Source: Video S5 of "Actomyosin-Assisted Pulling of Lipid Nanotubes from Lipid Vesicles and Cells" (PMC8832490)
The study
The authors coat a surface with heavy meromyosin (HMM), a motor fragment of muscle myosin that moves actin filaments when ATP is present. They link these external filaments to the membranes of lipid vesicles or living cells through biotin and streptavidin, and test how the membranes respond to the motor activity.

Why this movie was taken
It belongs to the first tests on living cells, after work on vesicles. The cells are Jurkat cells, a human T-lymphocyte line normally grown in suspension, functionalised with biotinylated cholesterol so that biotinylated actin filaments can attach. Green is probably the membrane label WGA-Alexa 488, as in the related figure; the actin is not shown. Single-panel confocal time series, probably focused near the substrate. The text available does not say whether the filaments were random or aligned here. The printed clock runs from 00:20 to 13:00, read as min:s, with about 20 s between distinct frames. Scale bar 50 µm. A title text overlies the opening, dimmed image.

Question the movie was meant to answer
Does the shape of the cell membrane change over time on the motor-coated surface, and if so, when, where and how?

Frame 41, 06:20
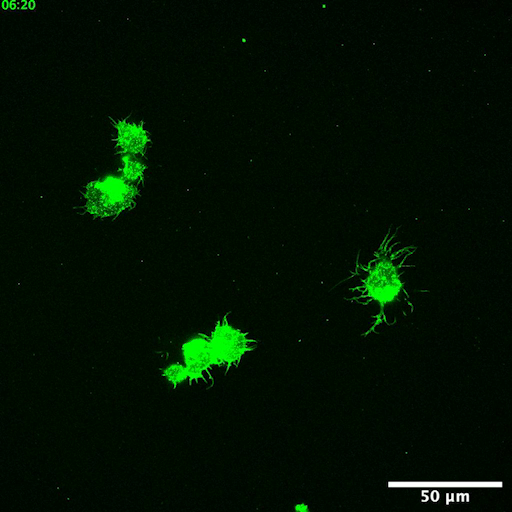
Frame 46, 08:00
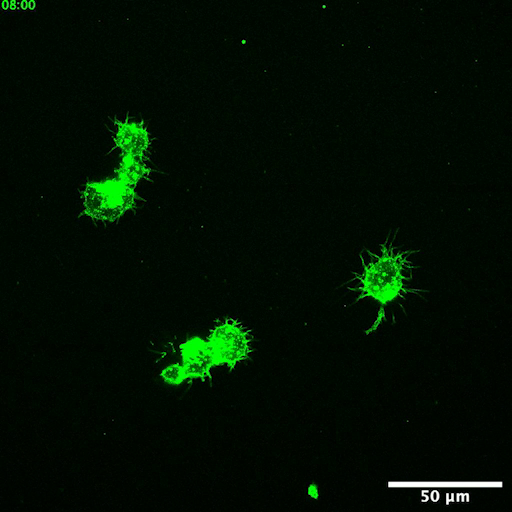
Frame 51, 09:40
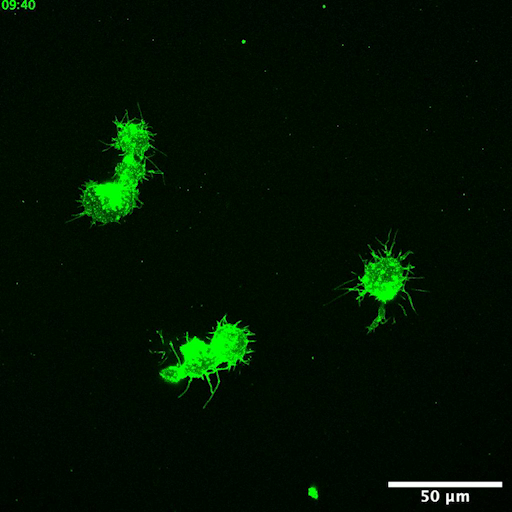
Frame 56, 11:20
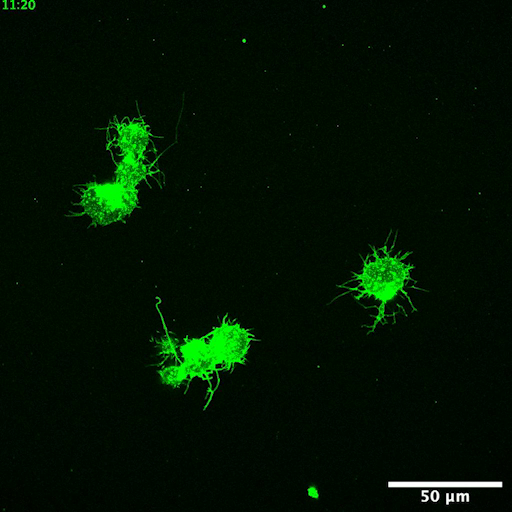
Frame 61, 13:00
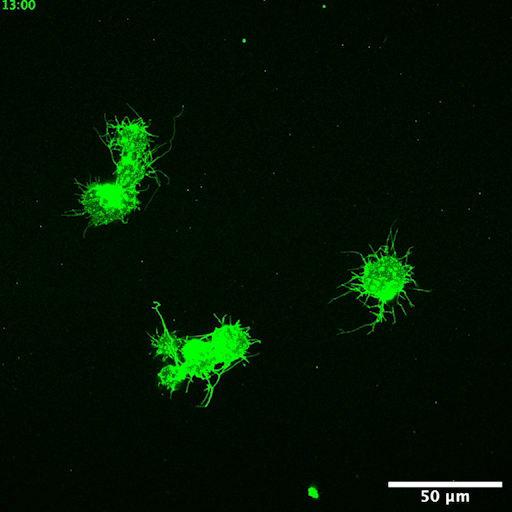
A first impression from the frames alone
New tubes start dim and gain membrane signal over one to three minutes, even without shortening. Seen: the chain's process is faint at 10:00 and strong by 10:40-11:20 at nearly constant length. The isolated cell's lower thread brightens by 12:00 while still extended, and the upper thread also brightens. Established: a tube at fixed membrane tension should keep its radius, and WGA binds glycoproteins, many of which the cortex slows. Inference: the lipid may be drawn out first and the glycoproteins follow, or the tube may widen as tension falls, zip with a second tube, or be invaded by the cell's own actin. Late glycoprotein entry would mean that fast pulling sorts membrane components.

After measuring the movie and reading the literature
Pulled membrane threads brighten after forming; cause unknown
Threads of membrane pulled from T cells often start dim and get brighter over the next minute or two, sometimes without getting shorter, but older threads on the same cell brighten at the same time, so the movie cannot tell late protein entry from slackening, thickening or a small height change.

The test that would settle the cause cannot be run: no movie opened gives a lipid dye and WGA on the same tube, and neither force, width nor height was recorded. What follows is a checked observation with an open mechanism.

Threads pulled from Jurkat cells by gliding actin are thinner than the microscope resolves, so brightness reports labelled membrane per micrometre. I measured the reader's three threads and one more. All four brighten; three of four gain at least partly without shortening. The cleanest is the isolated cell's left thread, which rises from 48 to 125 in two minutes at a steady position and then stops rising. The isolated lower thread rises from 27 to 73 near its base while still extended. The upper thread rises from 59 to 84 near its base at constant length. The chain's process differs: one step of about 1.5 times, in the 20 s when its tip recoils and hooks.

This is not a rule for every thread. One earlier thread stayed dim for over two minutes, and one on the small upper cell stayed flat for as long. Flat threads and a steady fixed spot argue against a global gain.

I first favoured slackening because brightness appeared tied to recoil. Checking with fixed windows weakened this. Only one of three threads gains clearly at recoil. In S12, the apparent link between length and brightness (rho -0.82) comes mainly from a dim moving tip and disappears in the middle window (rho -0.04).

The most telling result is that the isolated cell's other three measured threads, old and young, brighten together from frame 53 to 57, while threads on the other clusters do not. A cell-wide change, such as falling membrane tension or a small change in the cell's height, fits this better than each tube filling by age. Relaxation and widening remain my leading explanation at about 40%, by inference; focus is at 25% and late glycoprotein entry at 18%.

That tether brightness follows radius and force is known from neurons (PMC11580022). The source paper shows this field in Fig. 3a but analyses length, number and actin, not brightness; Figs 3, 4, S9, S10 and S11 contain no such plot. What is left is a small description: four threads on one movie's cells, with one partial repeat in S12.

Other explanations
1. Focus or height change of a thread or cell (about 25%). For: the isolated cell's threads brighten together; plane shifts around frames 46-50; a cell body settles beside the chain's process from frame 53. Against: flat threads elsewhere, steady fixed spot, FWHM little changed; a sub-micrometre local change is not excluded.
2. Late entry of WGA-binding glycoproteins (about 18%). For: gains without shortening in 3 of 4 threads, a smooth rise to plateau in the left thread, and the upper thread's base window rising before its distal window. Against: the chain's abrupt step; old and young threads of one cell rising together; one top thread flat for over 2 min; a thin thread staying dim. The base-first pattern also fits membrane inflow, a height slope or merging at the base.
3. Zippering or a second tube (about 12%). For: lower chain threads merge; a second strand joins the upper thread's base by frame 61. Against: no second strand visible along the left or lower isolated threads.
4. Unbound WGA still binding, actin invasion, display (about 5% together). No wash is described in the passage read. Actin lies within the first 6 um in the paper; WGA does not report it, but it could widen a tube base. Contrast was adjusted and linearity is unknown. No rise was common to all threads.

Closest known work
Nearest: PMC11580022 (opened). Same: tether fluorescence changes over time and scales with radius, inversely with force; tension relaxes after pulling stops, and in HeLa cells tension does not spread over micrometres within minutes. Differs: optical trap, lipid dye, neurons, measured force. Left as new: only the description of dim-to-bright WGA threads in motor-pulled Jurkat cells, 4 threads in one movie.
PMC13578904 (opened): actin growth, retraction and buckling in axonal nanotubes; no WGA time course.
PMC8230032 (opened): leukocyte tether review; no label-entry time course in the passages read.
PMC8832490 (source, opened): no brightness analysis.
Searches for delayed or filtered protein flow into tethers gave no direct match; limited abstract search.

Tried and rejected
My earlier claim that the largest gain comes at recoil: true for 1 of 3 of the reader's threads in fixed windows, so dropped. S12 reversibility as evidence for tension: fails in fixed windows, so dropped. Saturation and global gain: not supported. S12 as a lipid-dye control: title says DOPE-Atto488, caption says WGA-Alexa488. My unfollowed band controls were replaced by peak-following ones. A universal age rule: dim and flat threads contradict it.

